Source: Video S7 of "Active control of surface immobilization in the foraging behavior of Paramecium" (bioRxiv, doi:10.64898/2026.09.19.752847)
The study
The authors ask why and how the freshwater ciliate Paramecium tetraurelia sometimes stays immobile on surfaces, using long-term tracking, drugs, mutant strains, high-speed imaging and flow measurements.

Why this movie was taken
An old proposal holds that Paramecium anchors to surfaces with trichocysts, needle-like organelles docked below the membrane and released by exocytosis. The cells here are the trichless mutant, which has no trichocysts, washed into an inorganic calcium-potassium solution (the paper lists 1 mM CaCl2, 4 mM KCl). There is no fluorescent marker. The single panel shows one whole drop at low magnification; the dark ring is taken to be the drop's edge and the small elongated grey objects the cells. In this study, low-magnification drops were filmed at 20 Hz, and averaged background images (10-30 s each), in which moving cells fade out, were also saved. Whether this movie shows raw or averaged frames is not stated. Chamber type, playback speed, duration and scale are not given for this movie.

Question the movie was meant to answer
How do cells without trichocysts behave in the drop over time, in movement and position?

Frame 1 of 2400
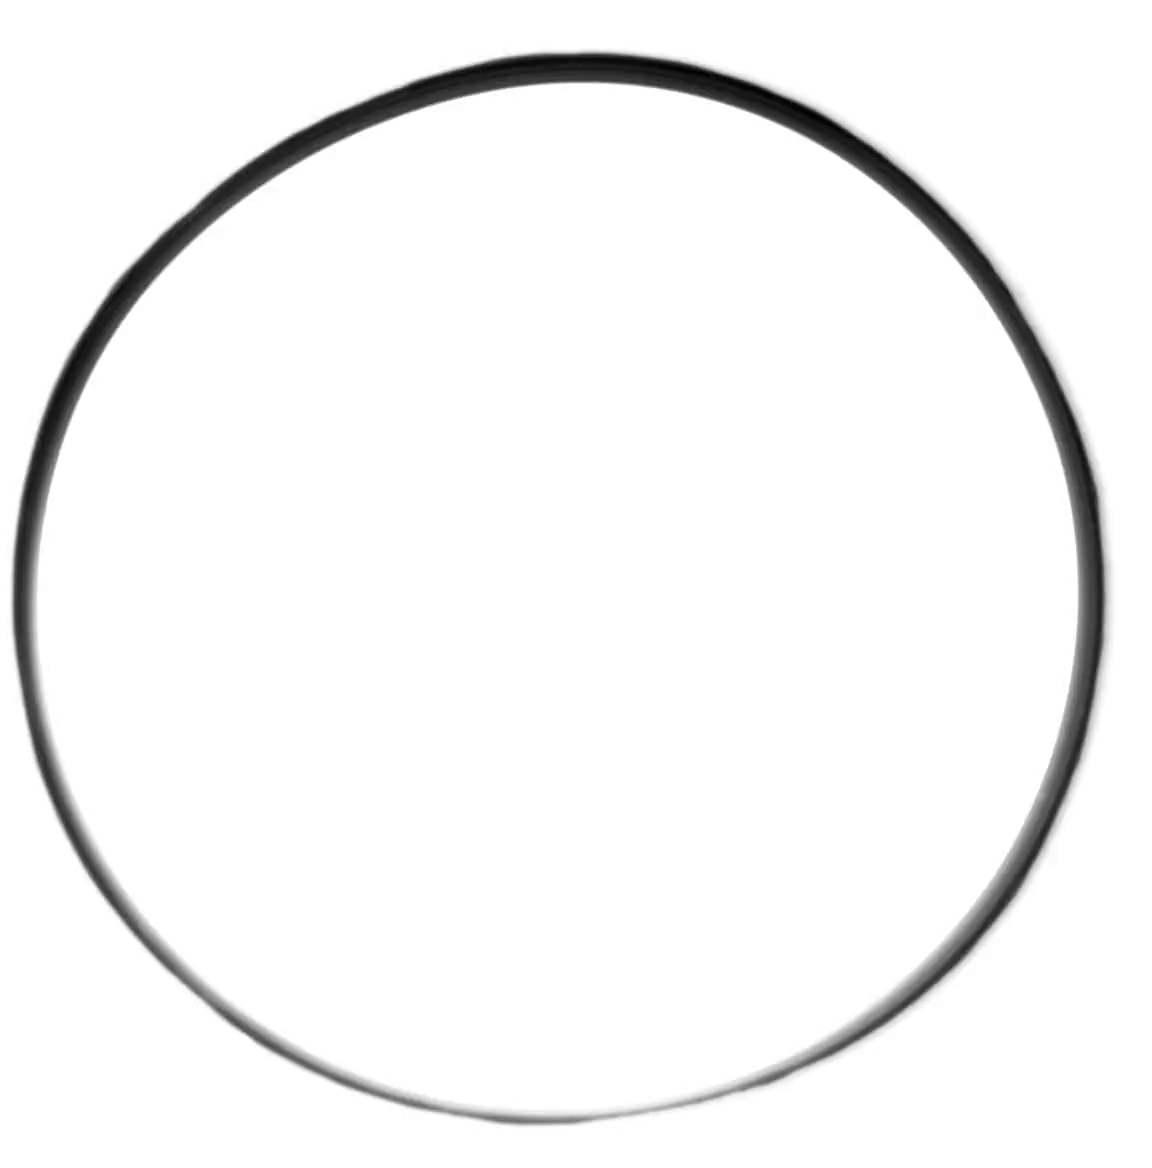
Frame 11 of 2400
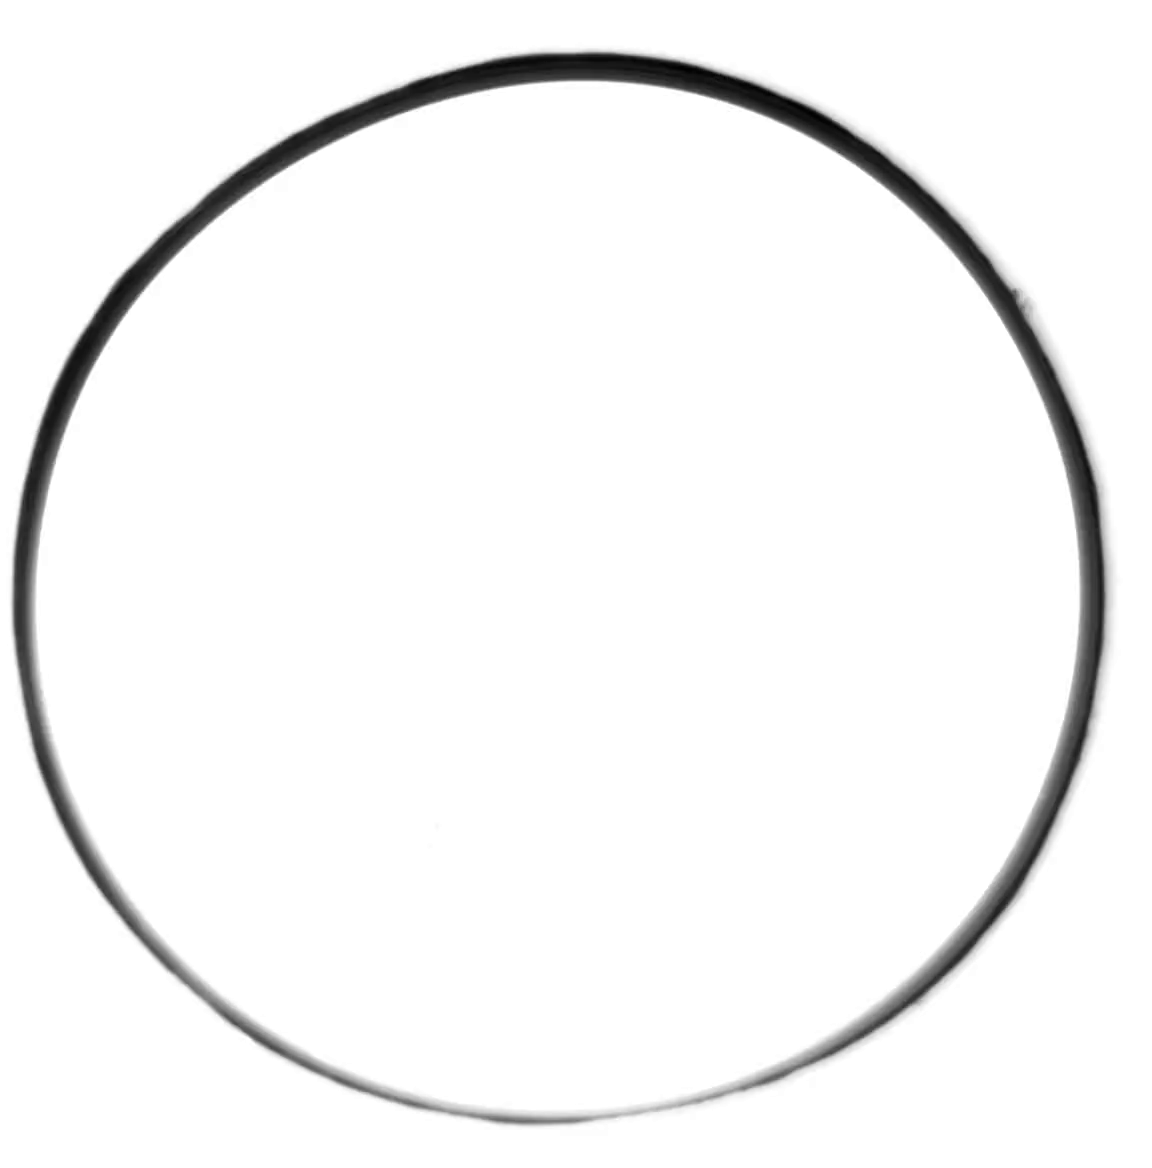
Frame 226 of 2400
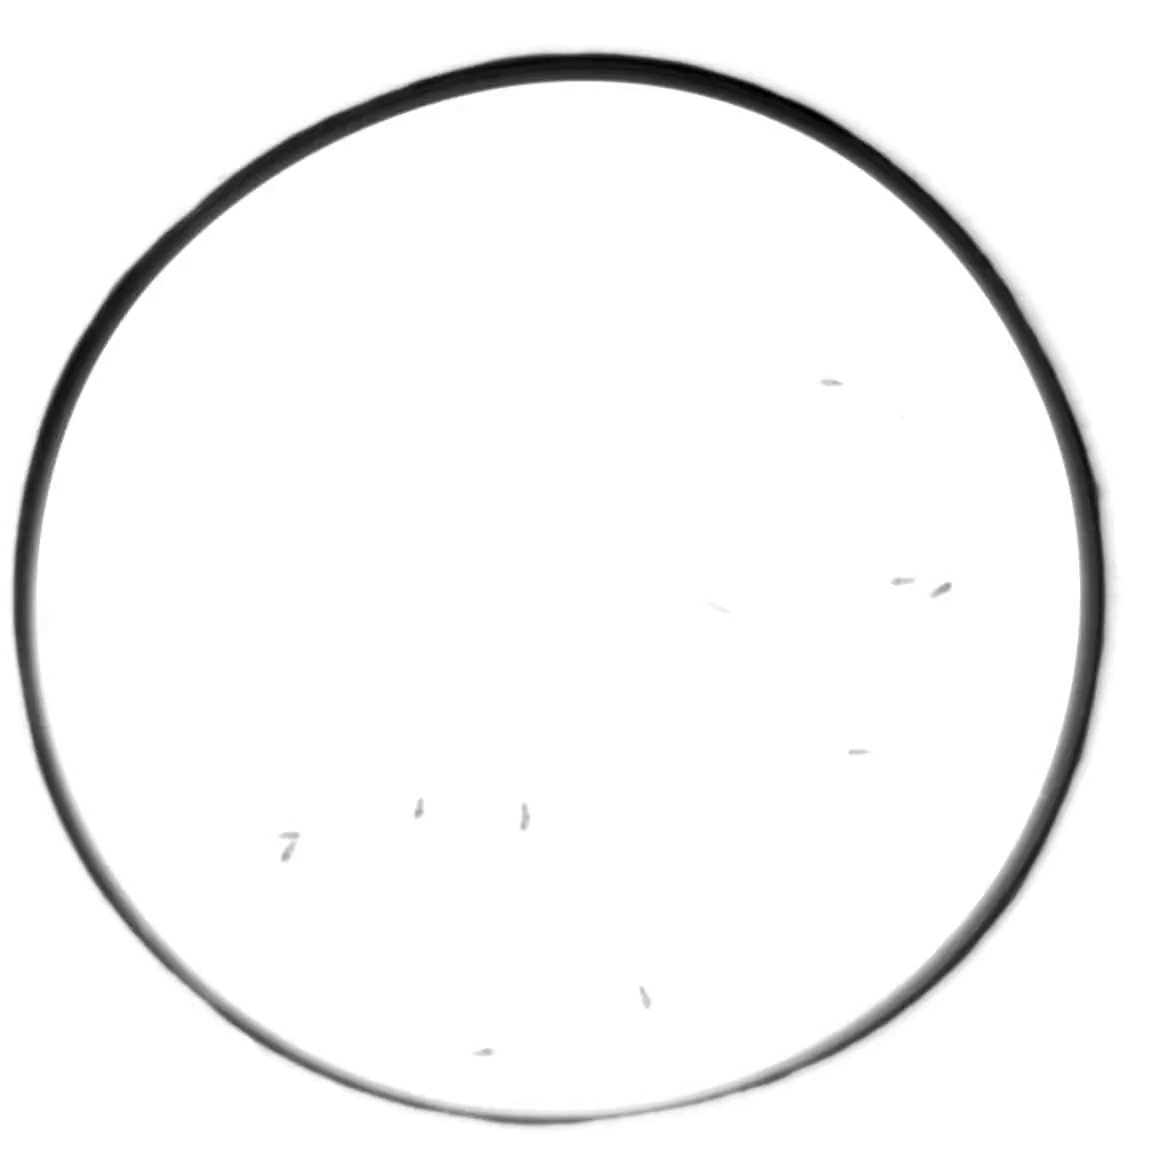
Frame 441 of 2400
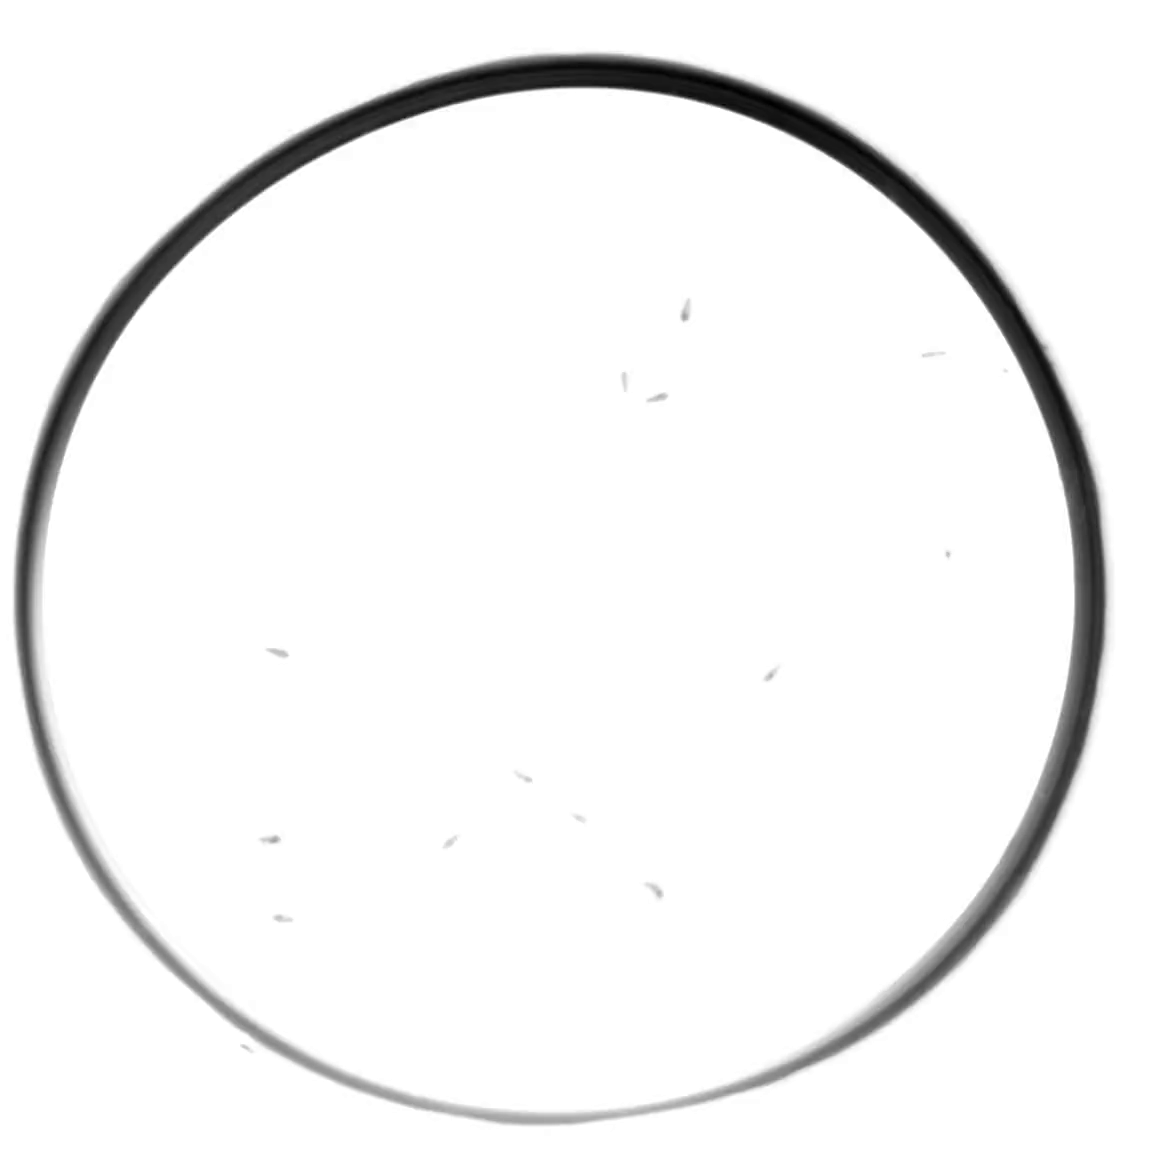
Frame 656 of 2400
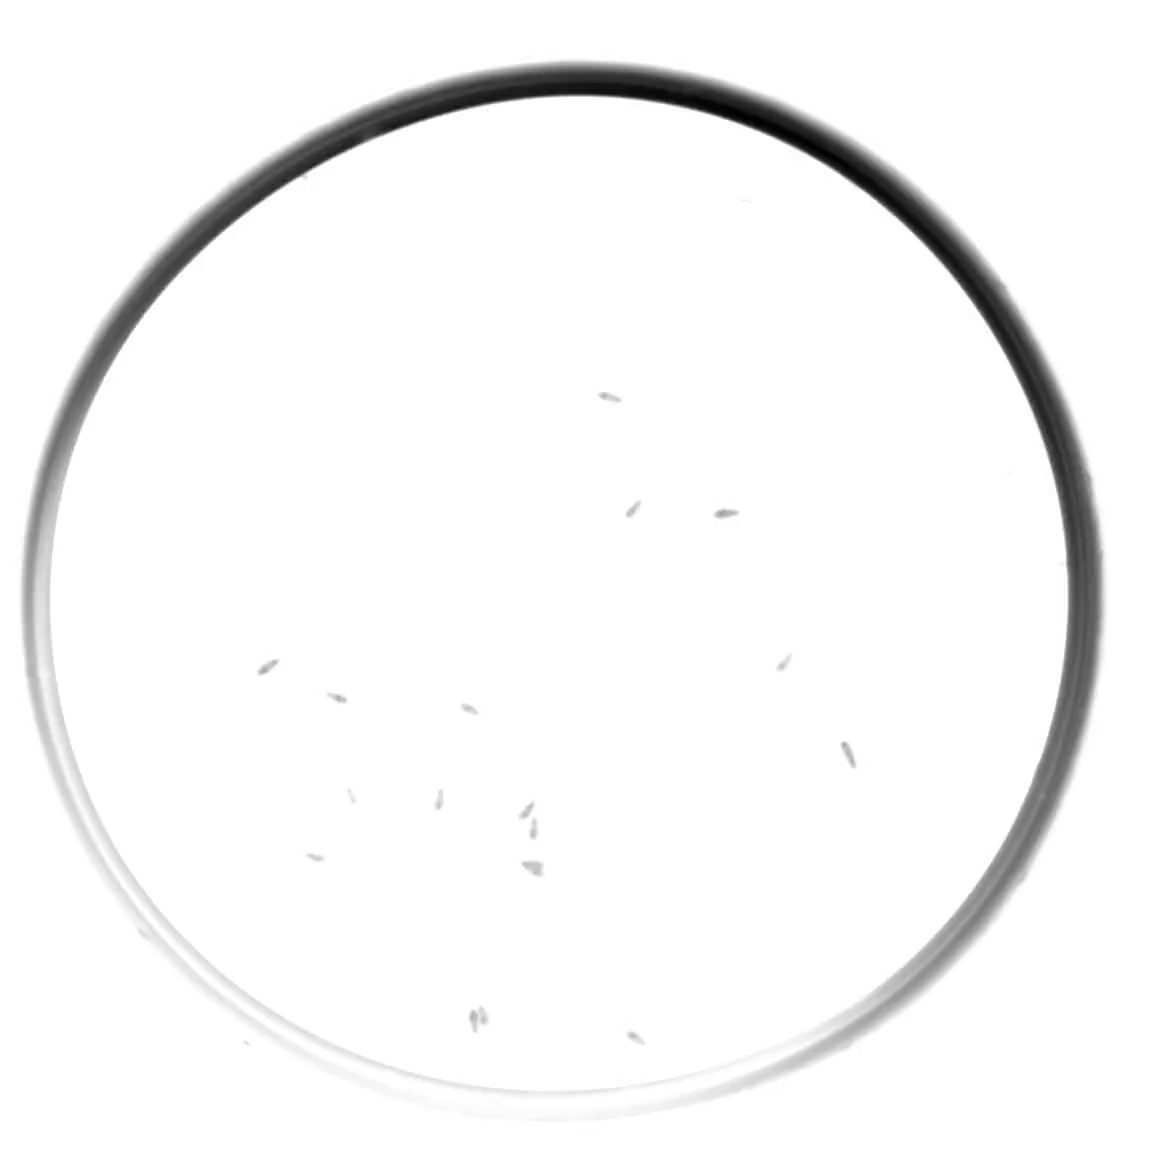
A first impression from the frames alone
Resting begins late and builds slowly to a fluctuating plateau. Seen: the interior is blank at frame 1, holds about ten bodies by frame 226, dips around frame 387, and nears twenty before frame 656; later counts mostly fluctuate from the mid-teens to the mid-twenties. Inference: the propensity to settle changes with time in the drop. Recovery from washing, electrical adaptation to the potassium-calcium solution, surface conditioning, or a thinning drop that raises surface encounters could each explain it. Simple landing at a constant rate would approach its plateau over about one mean dwell time, yet many stops last only some twenty frames.

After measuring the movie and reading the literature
Cells start resting gradually after washing
In one drop of Paramecium lacking trichocysts (their needle-like organelles), hardly any cells rest at first and more do so gradually until a plateau; the paper already plots a similar gradual onset for normal cells in the same salt solution.

Paramecium alternates between swimming and holding still against a surface. This movie shows one drop of mutants without trichocysts in a sodium-free calcium-potassium solution. Three things the causal claim needs are missing and cannot be had from the movie: the total number of cells, a sodium-added mutant control, and a second drop. What follows is therefore a description of one drop plus an inferred cause.

Swimmers are absent, as expected of averaged background frames, so each body is taken as a cell at rest for much of one interval; the averaging is inferred from the picture.

The reader's description holds. Automated counts start at zero, stay at 2-5 in the first hundred frames, reach 15 at frame 265, fall to 6 near frame 380, and level off at 15-19 from about frame 570. Afterwards they average 18, range 11-26. Contrast of resting cells is strongest early, so the low start is not a display effect. The dip is within chance.

The inference that settling changes with time is partly supported. Constant landing and leaving rates predict 11-16 resting cells over the first 200 frames; the movie has 4, lower than every run in 12 of 12 simulated settings. But landings did not rise over the first 400 frames (14 per 100 frames in both halves). The early increase came from longer stays, 34 to 81 frames; landings rose only later, to 26. After frame 1200 stays shortened again as landings rose further, which may partly reflect tracks cut by falling contrast. Drop shrinkage is a poor cause: about 6% of area was lost by frame 657, most of it later while the count was near its plateau.

The same kind of count on Video S4, wild type in culture medium, returns the rise, peak and decline of Fig. 1C. That is 1 of 3 movies opened; the other two were not counted.

The paper already contains the phenomenon in wild type. Figures 3A and 3E plot rising rest after washing into this solution over 15-30 minutes, nearly abolished by added sodium in 3E. Fig. 3C differs: cells on plastic rest at 70-80% from the first point. The text says trichless cells attach transiently like normal cells, without a curve. The simplest reading is that mutants show the same slow response to the new ionic environment.

The time scale is open. Video S5 runs at about 5 s per frame and Video S4 at 15 s; half-plateau here would fall near 20 minutes or near an hour. That resting does not fade by the end, unlike Fig. 3C and 3E, is a lead, not a finding.

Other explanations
Constant-rate landing: rejected by a check in 12 of 12 settings (about 3%); the model assumes a fixed cell number and one dwell class.
Averaging start-up or white clipping: cannot last 100+ frames, and contrast bias runs the wrong way (about 3%).
Drop shrinkage raising encounters: interior area is down only about 6% by frame 657 and 28% by 2241, while most of the rise comes before 657; the described chambers hold drops between fixed plates, but which chamber this is is not stated (about 4%). Salt concentration by evaporation is untested and could affect late turnover.
Surface conditioning by cells: untested here; falling wild-type resting over hours (Fig. 3C) speaks against simple conditioning (about 7%).
Cell division: cannot give the early rise from near zero (about 1%), could feed the plateau.
Recovery from handling: not excluded in the mutant; the wild-type sodium drop stays low after what is presumably the same handling (about 7%).

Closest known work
Nearest: source preprint 10.64898/2026.09.19.752847 (opened), Fig. 3A and 3E: same solution, same gradual rise, wild type. Left as new: a counted curve for one trichless drop, split into landings and dwell; this is a modest addition.
PMC8208649 (opened, keyword passages): thigmotaxis and resting posture; no time course after washing in those passages.
PMC9946239 (opened, keyword passages): same 4 mM KCl / 1 mM CaCl2 solution, at least 3 h adaptation before experiments; no resting counts in those passages.
PMC10206458 (not opened; search listing only): P. tetraurelia contacts with obstacles.
Iwatsuki et al., Kitamura and Machemer et al. 1993 are known only through the source paper's citations.

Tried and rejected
The dip near frame 387 as a synchronous release: within chance, and the rim area changes smoothly there. Drop shrinkage as a clock between movies: the Video S4 rim is only partly visible and chambers differ. Matching Fig. 1G calibrated Video S5 only. A simple rise in landing rate as the whole explanation: landings were flat over frames 1-400. Checks failed because movies were not yet opened. Searches found no listed PMC paper with a resting time course after washing.

